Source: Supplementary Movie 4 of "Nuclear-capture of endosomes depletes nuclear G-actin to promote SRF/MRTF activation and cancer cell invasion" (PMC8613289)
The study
The authors use cultured cancer cells to ask how hepatocyte growth factor (HGF), which activates the receptor MET, affects the trafficking of another cell-surface receptor, EphA2, and how signals reach the nucleus.

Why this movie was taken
It is the wild-type condition, to be compared with a cell carrying a mutant EphA2 (movie 5) and one depleted of the small GTPase RhoG (movie 6). A live H1299 cell (human lung cancer line) expresses wild-type EphA2-GFP (green, the receptor) and mCherry-Lifeact (red, labels F-actin); the frame label WT refers to the EphA2. Single panel, Airyscan confocal, deconvolved. The supplement says HGF (10 ng/ml) was added at the start of the movie; the methods also mention first images taken before HGF, so the exact frame of addition is unsure. Methods give one image per minute for 40 min; the file has 40 frames. No clock or scale bar is visible in the frames seen. The first frame has the word 'nucleus' beside a dotted line. The authors added arrows to mark events of interest.

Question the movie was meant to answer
After HGF, how do the EphA2 and F-actin signals behave over time, and where in the cell?

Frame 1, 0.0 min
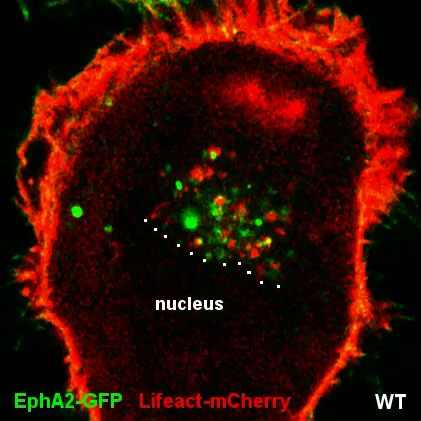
This H1299 lung cancer cell carries EphA2, a receptor tyrosine kinase that binds ephrins on neighbouring cells but can also signal without ligand in tumour cells. Like other receptors, it cycles between the plasma membrane and endosomes. Actin can help at several steps, shaping membrane ruffles, driving uptake, and forming small patches on endosomes that aid sorting and movement. HGF activates MET, which in other cells drives Rho-family GTPases, ruffling and migration. The experiment asks whether HGF redirects EphA2 and actin inside the cell, perhaps toward the nucleus.

At this point the cell is already polarised and active at its edge: Lifeact marks a broad, ruffled F-actin rim around the front and flanks, thinning to a narrow cortex alongside the nucleus. On one flank the rim arches around an empty space, probably a membrane fold that could close into a macropinosome. EphA2 lines the surface dimly but continuously, with more in ruffles and fine protrusions, while its brightest signal sits in vesicles clustered beside the nucleus, probably endosomes or lysosomes near the Golgi. F-actin puncta lie among them, some touching or overlapping EphA2, so this pool exists at the outset. A few EphA2 vesicles lie nearer the edge. Because the time of HGF addition is uncertain, this is best treated as the baseline.

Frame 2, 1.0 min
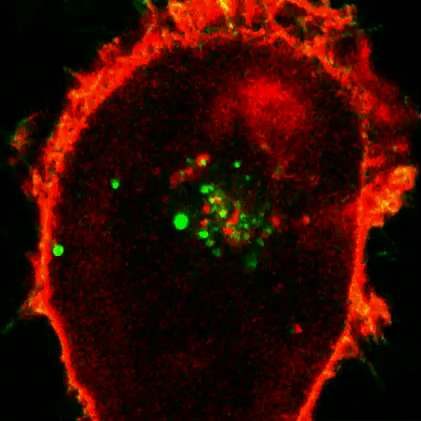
The cell is remodelling its edge much faster than its internal EphA2 pool. The Lifeact-marked fold that arched off one flank has opened or collapsed within a minute, leaving a compact F-actin band and a detached-looking scrap of membrane outside it. No matching large vacuole appears inside, which argues against the macropinosome suggested earlier, though the fold could have left the optical plane. Elsewhere on the front and opposite flank, ruffles have reshaped and some now carry more overlapping EphA2 and Lifeact signal, probably because folded membrane stacks receptor and cortex together. This turnover fits Rac- and Arp2/3-driven actin assembly, but the cell was already ruffling, so it cannot be credited to HGF.

Beside the nucleus, EphA2 vesicles and F-actin puncta remain intermingled, with the largest EphA2 vesicle still at the cluster's margin. The peripheral vesicles have new positions, probably through transport, but one-minute sampling cannot match them individually or give their direction.

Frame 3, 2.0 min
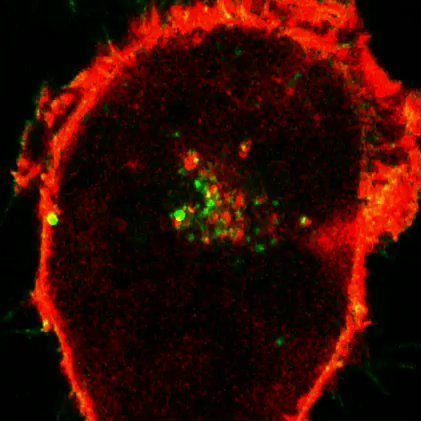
The cell now gains F-actin where its EphA2 vesicles cluster: Lifeact signal there nearly doubles within a minute, mostly as a haze of closely packed or out-of-plane actin among the puncta. The largest EphA2 vesicle, bare until now, carries Lifeact on it and against one side, and a punctum outside the cluster pairs an EphA2 spot with an F-actin spot. This could be branched actin assembling on endosomes, where it helps organise sorting domains in other cells [PMC3380866]. But the diffuse Lifeact patch behind the front disappears in the same minute. If that patch was a dorsal ruffle, it may have swept back over the cluster, and a small focus shift could also add haze.

The cell also pushes its membrane out hardest on one flank: the small, folded ruffle there has spread into a broad, F-actin-rich sheet, with EphA2 overlapping Lifeact in its thicker part. Such rapid spreading probably reflects local Rac-driven branched actin assembly, though ruffling here predates any clear response. A bright EphA2 vesicle sits in the opposite cortex; if it is the one that lay inside that flank at 0 min and against the cortex at 1 min, it moved outward, not toward the nucleus.

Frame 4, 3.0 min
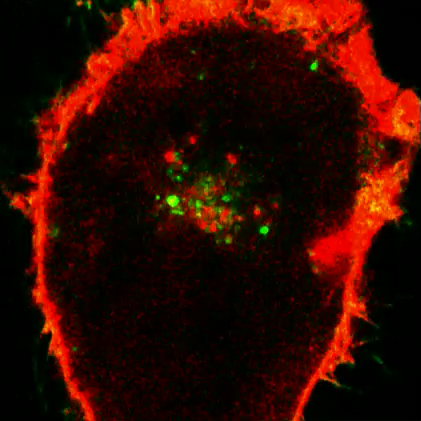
The cell is now pulling in or folding the flank sheet it spread a minute ago. Its lower part has narrowed toward the cortex, EphA2 and Lifeact overlap in what remains, and a thin actin strand bounds a gap beside it. Just below, a diffuse Lifeact patch inside the cell outline has become a dense wedge with small EphA2 spots at its inner tip. This is probably a ruffle folding back over the cell, although cortical actin assembling inward or a focus change could look similar. Neither shows that EphA2 has been internalised.

Beside the nucleus, F-actin stays nearly as high among the EphA2 vesicles as a minute ago, still mostly as haze with a few dense puncta. The largest EphA2 vesicle still carries Lifeact a little above its surroundings, so this contact has lasted a second frame, although haze over the cluster would contribute. The outlying EphA2–actin pair is not recognisable. A bright EphA2 vesicle now lies beneath the front, while the one at the opposite cortex has faded; their origin and fate are unresolved. No net shift of EphA2 toward the nucleus is evident yet.

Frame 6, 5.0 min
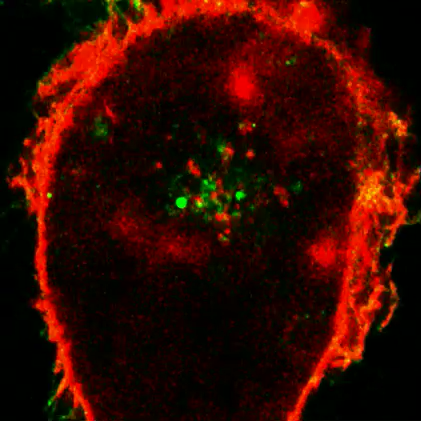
The cell is shifting its ruffling rearward along one flank. The dense sheet there breaks down over two minutes into thin strands, while the spiky cortex behind it puts out a lacy, Lifeact-rich ruffle, mostly in the last minute. EphA2 still overlaps F-actin in the surviving thick fold. This suggests local actin disassembly with fresh assembly next door, rather than simple withdrawal. On the opposite flank, an open, looped ruffle appears and then compacts.

Among the EphA2 vesicles, the haze of F-actin clears and Lifeact returns to its starting level by 5 min, leaving scattered puncta, so the rise at 2–3 min was a short pulse. The largest EphA2 vesicle stays put; it still carries Lifeact at 4 min and is bare again at 5. As the haze clears, diffuse Lifeact gathers beside the cluster at 4 min and forms an arc on its nuclear side at 5, as if an actin sheet had passed over the cluster, though one plane cannot show that.

The inward wedge has become a rounder Lifeact patch inside the cortex, and another has condensed behind the front; these blurred patches are probably dorsal ruffles. A second bright EphA2 vesicle, if the same, has moved from the margin into the cluster. A sustained shift toward the nucleus is not shown.

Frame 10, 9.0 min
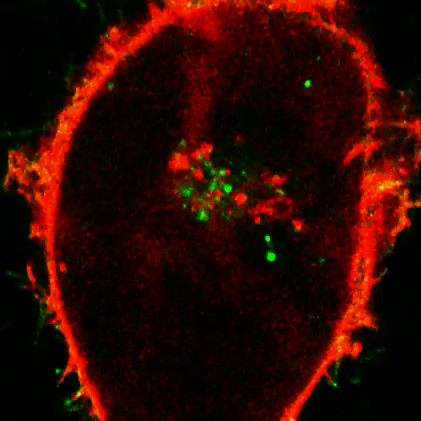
The cell again raises F-actin among its EphA2 vesicles, to about the level of the pulse at 2–3 min but now in larger structures. Actin spots form short chains at 7–8 min; at 9, larger Lifeact clumps sit at the cluster's front margin, and a hollow loop extends toward one flank. The loop could be actin around an endosome or incoming vacuole, but no clear EphA2 fills it. A diffuse Lifeact streak now runs from the front edge to the clumps, perhaps a dorsal fold or cortical bundle, so actin above or below the vesicles could contribute as well as Arp2/3-driven assembly on endosomes. The arc on the nuclear side lasts to about 8 min and then fades.

The largest EphA2 vesicle holds its place until 8 min, then is no longer recognisable. Two bright EphA2 vesicles appear rearward of the cluster, nearer the presumed nuclear region, where fainter spots lay at 7 and 8 min. They may have moved there or come into focus, so nuclear-directed transport remains unproven.

At the edge, the front-side flank collapses its ruffle by 6 min, rebuilds it by 8 and compacts it by 9, showing repeated rather than sustained protrusion.

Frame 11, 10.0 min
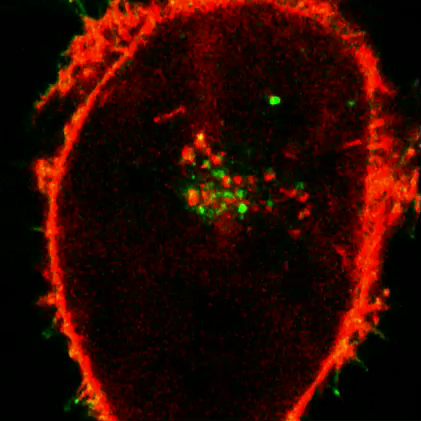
The cell throws out a new ruffle at the front shoulder within a minute: the thick, EphA2-flecked actin band there becomes a lacy Lifeact flap with an open cleft between it and a thinner cortex. This probably reflects a local burst of branched actin assembly. The flap could fold back and trap fluid, but it has not closed. Just behind it, the older ruffle has shrunk, so protrusion keeps changing site.

Beside the nucleus, the large actin clumps and hollow loop have given way to discrete puncta, several now overlapping EphA2 at the cluster's front and flank margins. Actin therefore persists among the vesicles while its form turns over quickly, which fits short-lived endosomal patches. A short actin rod with a dense end also appears between cluster and cortex, perhaps a tail behind a vesicle or a filament bundle, but no EphA2 marks it.

The two rearward EphA2 vesicles are gone, so they do not show lasting movement toward the nucleus. A bright EphA2 vesicle remains under the front, deeper than the one at 9 min if it is the same.

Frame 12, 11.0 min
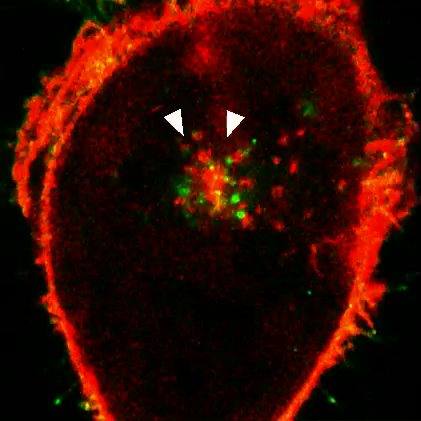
The cell now gathers F-actin into the middle of its EphA2 vesicle cluster: the separate puncta of a minute ago give way to a dense, irregular Lifeact mass, with EphA2 overlapping parts of it and brighter EphA2 vesicles around its margin. Lifeact signal in the cluster is now about 2.5 times its starting level. The authors' arrowheads first appear here; their legend says they mark actin increasing near an EphA2 vesicle. Branched actin assembling on several clustered endosomes could produce it, as could existing patches crowding together or hazy actin overlying the cluster. Similar clumps at 9 min dispersed within a minute, so persistence is the test. Other actin puncta, toward one flank, mostly lack EphA2, so not all internal actin marks this receptor's vesicles.

At the edge, the front-shoulder flap has extended rearward as a long fold beside the cortex, probably by continued local actin assembly. Its cleft is narrower but still open at the rear, so no macropinosome has sealed. The opposite flank raises a thin, hollow ruffle. The actin rod has nearly vanished, and the EphA2 vesicle under the front is only a faint blur, probably because it has left focus.

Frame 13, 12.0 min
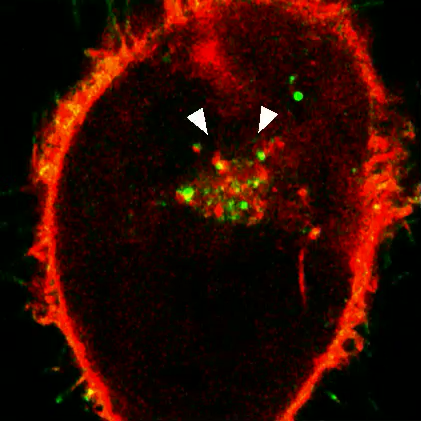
The cell keeps F-actin among its clustered EphA2 vesicles for a second minute, unlike the clumps at 9 min, and Lifeact there reaches its highest level so far, about 2.6 times the start. The dense central mass has opened into a broad, granular patch with EphA2 and Lifeact finely interspersed. This fits actin patches on many small, closely packed endosomes, though contact is not proof that actin is on their membranes. EphA2 signal in the cluster has not risen with it, so the change is in actin rather than in receptor delivery. The EphA2 vesicle at the flank margin is now sharp, with actin against one side. It was blurred a minute ago, as was a now-bright vesicle under the front, so focus probably explains much of their brightening. A diffuse Lifeact patch extends inward from the front toward the cluster, perhaps a dorsal ruffle.

At the front shoulder, the long fold has collapsed against the cortex into one EphA2-flecked band. The cleft is gone and no vacuole lies inside, so macropinocytosis is not supported. A slender actin rod has formed near the opposite flank, its front end close to an EphA2–actin punctum; a link is only a guess.

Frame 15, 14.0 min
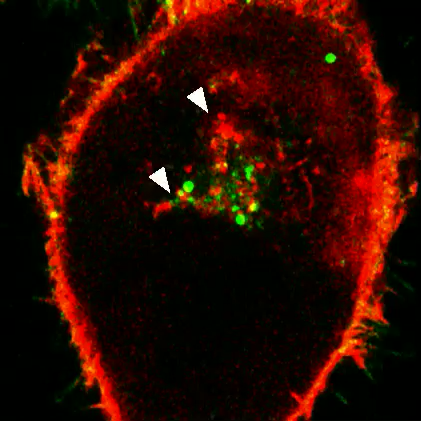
The cell has kept F-actin at its EphA2 cluster for a fourth minute, so this is a sustained episode, though its form keeps changing. At 13 min a dense Lifeact mass fills the cluster's front half while EphA2 lies mostly behind and beside it. By 14 min the mass has thinned, Lifeact in the cluster's core has dropped by about a third, and actin forms a beaded column reaching frontward, with a clump at its tip. A short bar has appeared at the flank margin beside small EphA2 spots. The authors' arrowheads follow both. Branched actin growing out from endosomes could produce these extensions, but the tip clump carries little EphA2 and may serve other membranes. The mass at 13 min is also hazy, with a diffuse streak just ahead of it, so an overlying ruffle could contribute. The column points away from the dark, presumed nuclear region, where neither forms bright structures.

The large flank-margin EphA2 vesicle persists without lasting actin contact. The vesicle under the front vanishes at 13 min; one nearer the cortex at 14 may be the same, moving outward.

At the front shoulder, the thick EphA2-flecked band thins as lacy ruffles lift outward.

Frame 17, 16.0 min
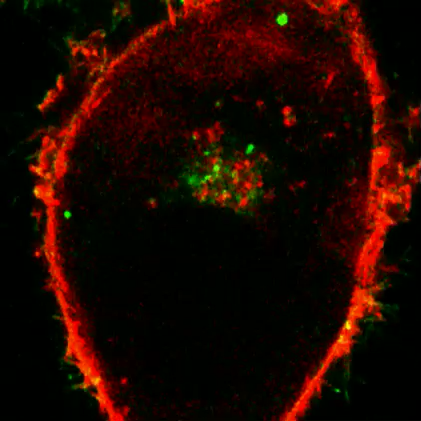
The cell now dismantles the actin extensions but keeps F-actin among its EphA2 vesicles. By 15 min the frontward column has lost its dense tip and broken into short pieces, while the flank bar has shrunk to a spot. By 16 min the cluster is a compact, granular patch, with many Lifeact puncta beside or overlapping EphA2. Lifeact there has fallen to roughly half its 12-min peak, yet remains above the start, so the episode is fading rather than over. Its changing form each minute fits repeated short-lived assembly on endosomes.

The large flank-margin EphA2 vesicle disappears at 16 min, leaving diffuse signal nearby; it may have left focus. An EphA2–actin spot sits in that flank's cortex until 15 min, then an EphA2 vesicle without actin lies just inside. This could be uptake, though another vesicle may have arrived. The front vesicle holds still, briefly touching actin, then appears nearer the front edge, if the same.

By 16 min the ruffles have thinned at the front and on both flanks, so protrusion has also ebbed. EphA2 still does not visibly enter the presumed nucleus.

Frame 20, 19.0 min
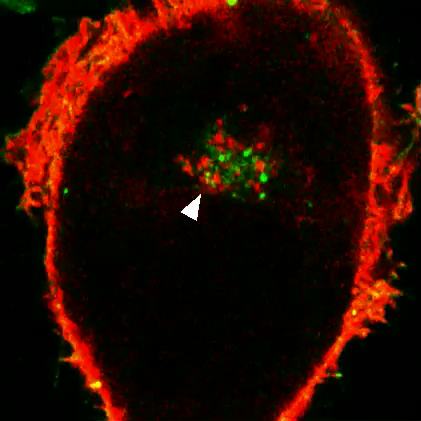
The cell launches a second pulse of F-actin among its EphA2 vesicles: at 17 min Lifeact there rises about one and a half times within a minute, as a dense carpet of puncta and haze crowding the vesicles. It falls through 18 and is back at the 16-min level by 19, leaving coarser spots mainly at the front and flank margins and more EphA2 vesicles without actin. The authors' arrowheads return at 17 and mark the margin facing the presumed nucleus, where EphA2 and actin touch, but neither visibly crosses it. A diffuse Lifeact streak reaches from the front shoulder toward the cluster at 17 min and fades within two minutes. It was probably a dorsal ruffle, and its timing means overlying actin could add to the pulse.

At the front shoulder, the cortex sprouts lacy loops by 17 min, thickens by 18 and by 19 is a broad, multilayered ruffle, one of the largest on this flank, with EphA2 overlapping its inner layers.

The large flank-margin EphA2 vesicle probably reappeared at 17 min, supporting a focus change at 16. The vesicle inside the flank cortex vanishes, then a smaller one appears nearly in place at 19, so inward uptake remains unsupported.

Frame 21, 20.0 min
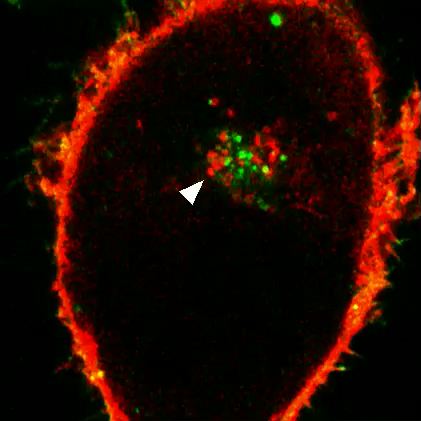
The cell breaks down most of its front-shoulder ruffle within a minute, so the largest protrusion on this flank was another short burst rather than a stable lamella. The layered F-actin sheet shrinks to one thick band with a few open loops, and the band itself sits slightly inward. EphA2 stays in the thicker folds, and faint EphA2-bearing threads lie outside, probably retraction fibres left by the withdrawing membrane. The opposite flank meanwhile builds a taller, layered ruffle, so actin assembly again changes site.

Beside the nucleus, bright EphA2 vesicles now occupy the middle of the cluster, with F-actin puncta grouped on both sides. Many still touch, and the flank-margin vesicle, if the same, now overlaps actin. The thinning at 19 min was therefore not the end of the association. An EphA2–actin pair lies frontward of the cluster, while faint EphA2 spots trail rearward without visibly entering the presumed nucleus.

A large EphA2 vesicle appears beneath the front, either arriving or coming into focus. The small one inside the flank cortex has gone, fate unknown.

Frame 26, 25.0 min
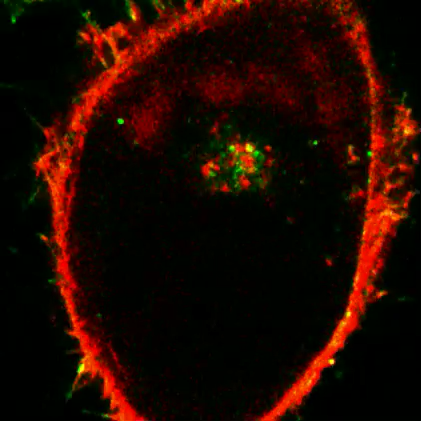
The cell keeps F-actin on and among its clustered EphA2 vesicles throughout these five minutes, rearranging it each minute, but the amount declines, dipping at 23 min and recovering only partly. At 23 min bright EphA2 vesicles fill the cluster's middle with actin around them and a small Lifeact loop just frontward; by 25 actin occupies the middle, overlapping EphA2, and the cluster is more compact, with no rearward trail. This extends the pattern of short-lived endosomal patches.

Ahead of the cluster, the cell gains a diffuse Lifeact patch at 22 min that broadens into an arc by 25. It may be a dorsal ruffle, which HGF induces in other cells [PMC11507850], though a focus shift could contribute. It carries little EphA2, and unlike the streak at 17 min it brings no rise of actin in the cluster.

The front shoulder lifts a long flap away from a thin cortex by 23 min, then collapses it into a meshed band, leaving no vacuole.

A bright EphA2 vesicle appears over the rear of the presumed nuclear region at 22 min only. It could lie above or below the nucleus, so nuclear entry remains unshown.

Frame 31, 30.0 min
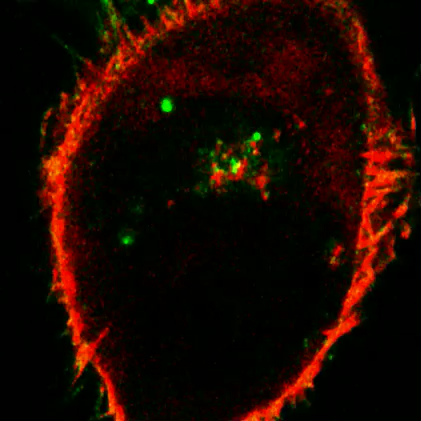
The cell keeps F-actin among its clustered EphA2 vesicles, and for a time the association spreads beyond the cluster. At 27 min an EphA2-actin pair sits off its front-shoulder side. By 28 min puncta extend that way, while thin, curved Lifeact threads with little EphA2 appear on the opposite side, lasting through 29. By 30 min these have mostly gone, and the cluster is looser, with actin mainly along its rear and flank margins. This fits actin patches on endosomes leaving or joining the cluster, direction unresolved.

The diffuse Lifeact arc broadens into a haze across the front and opposite flank. That weakens my dorsal-ruffle reading; dorsal cortex entering focus is equally likely.

A large EphA2 vesicle lies under the front at 27 and deeper at 28 and 30, suggesting inward transport if it is one vesicle; it is not clearly visible at 29. Another, blurred, appears beside the presumed nucleus at 30, without visible actin.

The front shoulder again lifts a flap and compacts it, leaving no vacuole, while the opposite flank's ruffle becomes ribbed.

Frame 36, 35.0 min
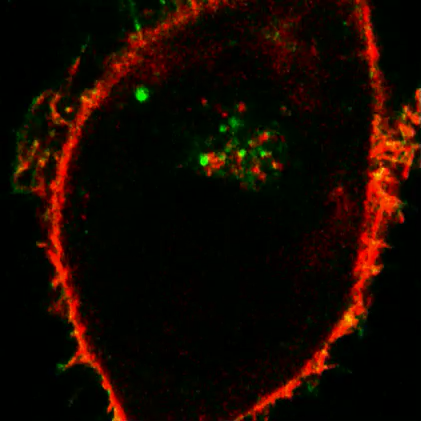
The cell still holds F-actin puncta among its clustered EphA2 vesicles, about 24 minutes after the dense mass first formed there, but the bursts have subsided and Lifeact in the cluster is near or slightly below its starting level. The narrow cortex has dimmed far less since the peak, so fading of the label alone is unlikely to explain this. Puncta reach frontward at 31 min, surround a large EphA2 vesicle at 32 and regroup by 35, with actin pressed against a bright EphA2 vesicle at the front-shoulder margin. Contacts keep changing partners, as expected of short-lived endosomal patches. Neither signal visibly enters the presumed nucleus.

The vesicle under the front lies nearer the edge at 31, is missing at 32, then shifts back and forth. If it is one vesicle, this weakens the inward transport I suggested at 30 min. The blurred vesicle beside the presumed nucleus is gone by 31.

The opposite flank thickens its ruffle until about 33 min, with more EphA2 overlap, then extends it rearward while it thins. The diffuse Lifeact haze also shifts rearward there, perhaps as dorsal actin remodels. The front shoulder, nearly smooth at 34, raises a broad, lacy, EphA2-bearing flap within a minute, another burst of probably branched assembly.

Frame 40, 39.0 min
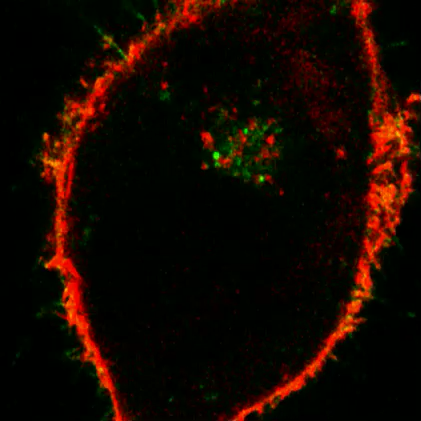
The cell ends the recording with F-actin puncta still among its EphA2 vesicles, but at roughly the level it started with. The cluster stretches at 36 min, compacts at 37, sends actin puncta frontward at 38 and by 39 is a rounder patch of fine EphA2 spots, with larger Lifeact clumps around its margins. EphA2 signal in the cluster is about half its starting level while the edge has not dimmed in parallel, so net accumulation here is not seen; sorting, degradation or a change of plane could explain the loss. Neither signal forms bright structures inside the presumed nucleus.

Bright EphA2 vesicles appear beneath both flanks, but mostly for one frame each. The one under the front shoulder could have slid rearward along the cortex until 37 min, yet at 38 one lies frontward again, so net inward transport remains unproven. An EphA2–actin pair inside the opposite flank at 38 leaves only actin nearby at 39.

The front-shoulder flap compacts by 37, lifts again at 38 and shortens, leaving no vacuole. A dense actin bar inside this cortex lasts one frame. Since ruffling and mixed puncta preceded any clear response, attributing the actin pulses to HGF needs an untreated control.

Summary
EphA2 is a receptor that cycles between the plasma membrane and endosomes, while actin shapes the cell edge and can assemble on endosomes to aid sorting. In this H1299 cell, EphA2 vesicles and F-actin puncta already mingled in front of the nucleus at 0 min, and the edge was already ruffling. F-actin among the vesicles then rose in pulses. Lifeact there nearly doubled at 2–3 min and was back by 5, rose again at 9, peaked at about 2.6 times the start at 11–13, and surged once more at 17–18. It then declined to about the starting level by 30–39 min, though puncta stayed among the vesicles throughout. This fits repeated, short-lived, probably branched actin assembly on endosomes, but much of each rise is hazy and could include actin above or below them. Ruffles meanwhile rose and collapsed within minutes on both flanks, without visibly sealing a macropinosome, and became smaller overall. The front edge moved beyond the field and the vesicle cluster shifted the same way, by migration or drift.

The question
The movie answers this partly. F-actin increases in pulses at the EphA2 cluster just in front of the nucleus, most strongly at 11–13 and 17–18 min, where the authors' arrowheads mark actin increasing near EphA2 vesicles. EphA2 does not accumulate there: its cluster signal falls by about half over the movie, while the edge keeps its EphA2. Mixing is clear, but precise overlap is only modestly above chance. Measured the same way, the one cell with mutant EphA2 fluctuated up to about 1.5 times its start, and the one RhoG-depleted cell declined over its first 27 min without a burst. With one cell each, this is suggestive only. Causation by HGF is not shown, since the time of addition is uncertain and none of the three is untreated. Delivery of EphA2 from surface to cluster is not shown here, because vesicles cannot be tracked at one-minute intervals in one plane. Neither signal forms bright structures in the presumed nucleus, and nuclear signalling is not reported.

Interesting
Diffuse Lifeact lies between edge and cluster around each pulse: a patch behind the front at 0–1 min, a streak from the front at 9–10, a patch at 11–13, and a streak from the shoulder at 17. After the first pulse an arc appears on the nuclear side. A dorsal ruffle or actin wave may sweep over the cluster, or edge and endosomal actin may be activated together. Confidence is high for the timing, low for the cause. Fast volumetric imaging with an Arp2/3 or WASH marker would distinguish these.

The largest EphA2 vesicle is bare at 0–1 min, carries Lifeact at 2–4 and is bare again at 5. Across the movie, bright EphA2 vesicles meet actin nearly as often as small ones. Actin contact may therefore be episodic rather than a mark of one compartment. Confidence is moderate. Rab5, Rab7 and WASH labelling with faster imaging would test it.

Diffuse Lifeact over the presumed nucleus dims strongly by 16 min. Loss of nuclear actin is possible, and the study models it, but nearby cytoplasm and both comparison cells dim too, so bleaching or image processing may explain it. Confidence in a nuclear effect is low. A raw-intensity nuclear actin reporter and a nuclear dye would test it.

Fine threads outside the cell carry EphA2 with little Lifeact (12, 20 and 39 min). They could be retraction fibres leaving receptor behind, or a neighbour's protrusions. Confidence is high that they exist, low on origin. Sparsely mixed, differently tagged cells would distinguish these.

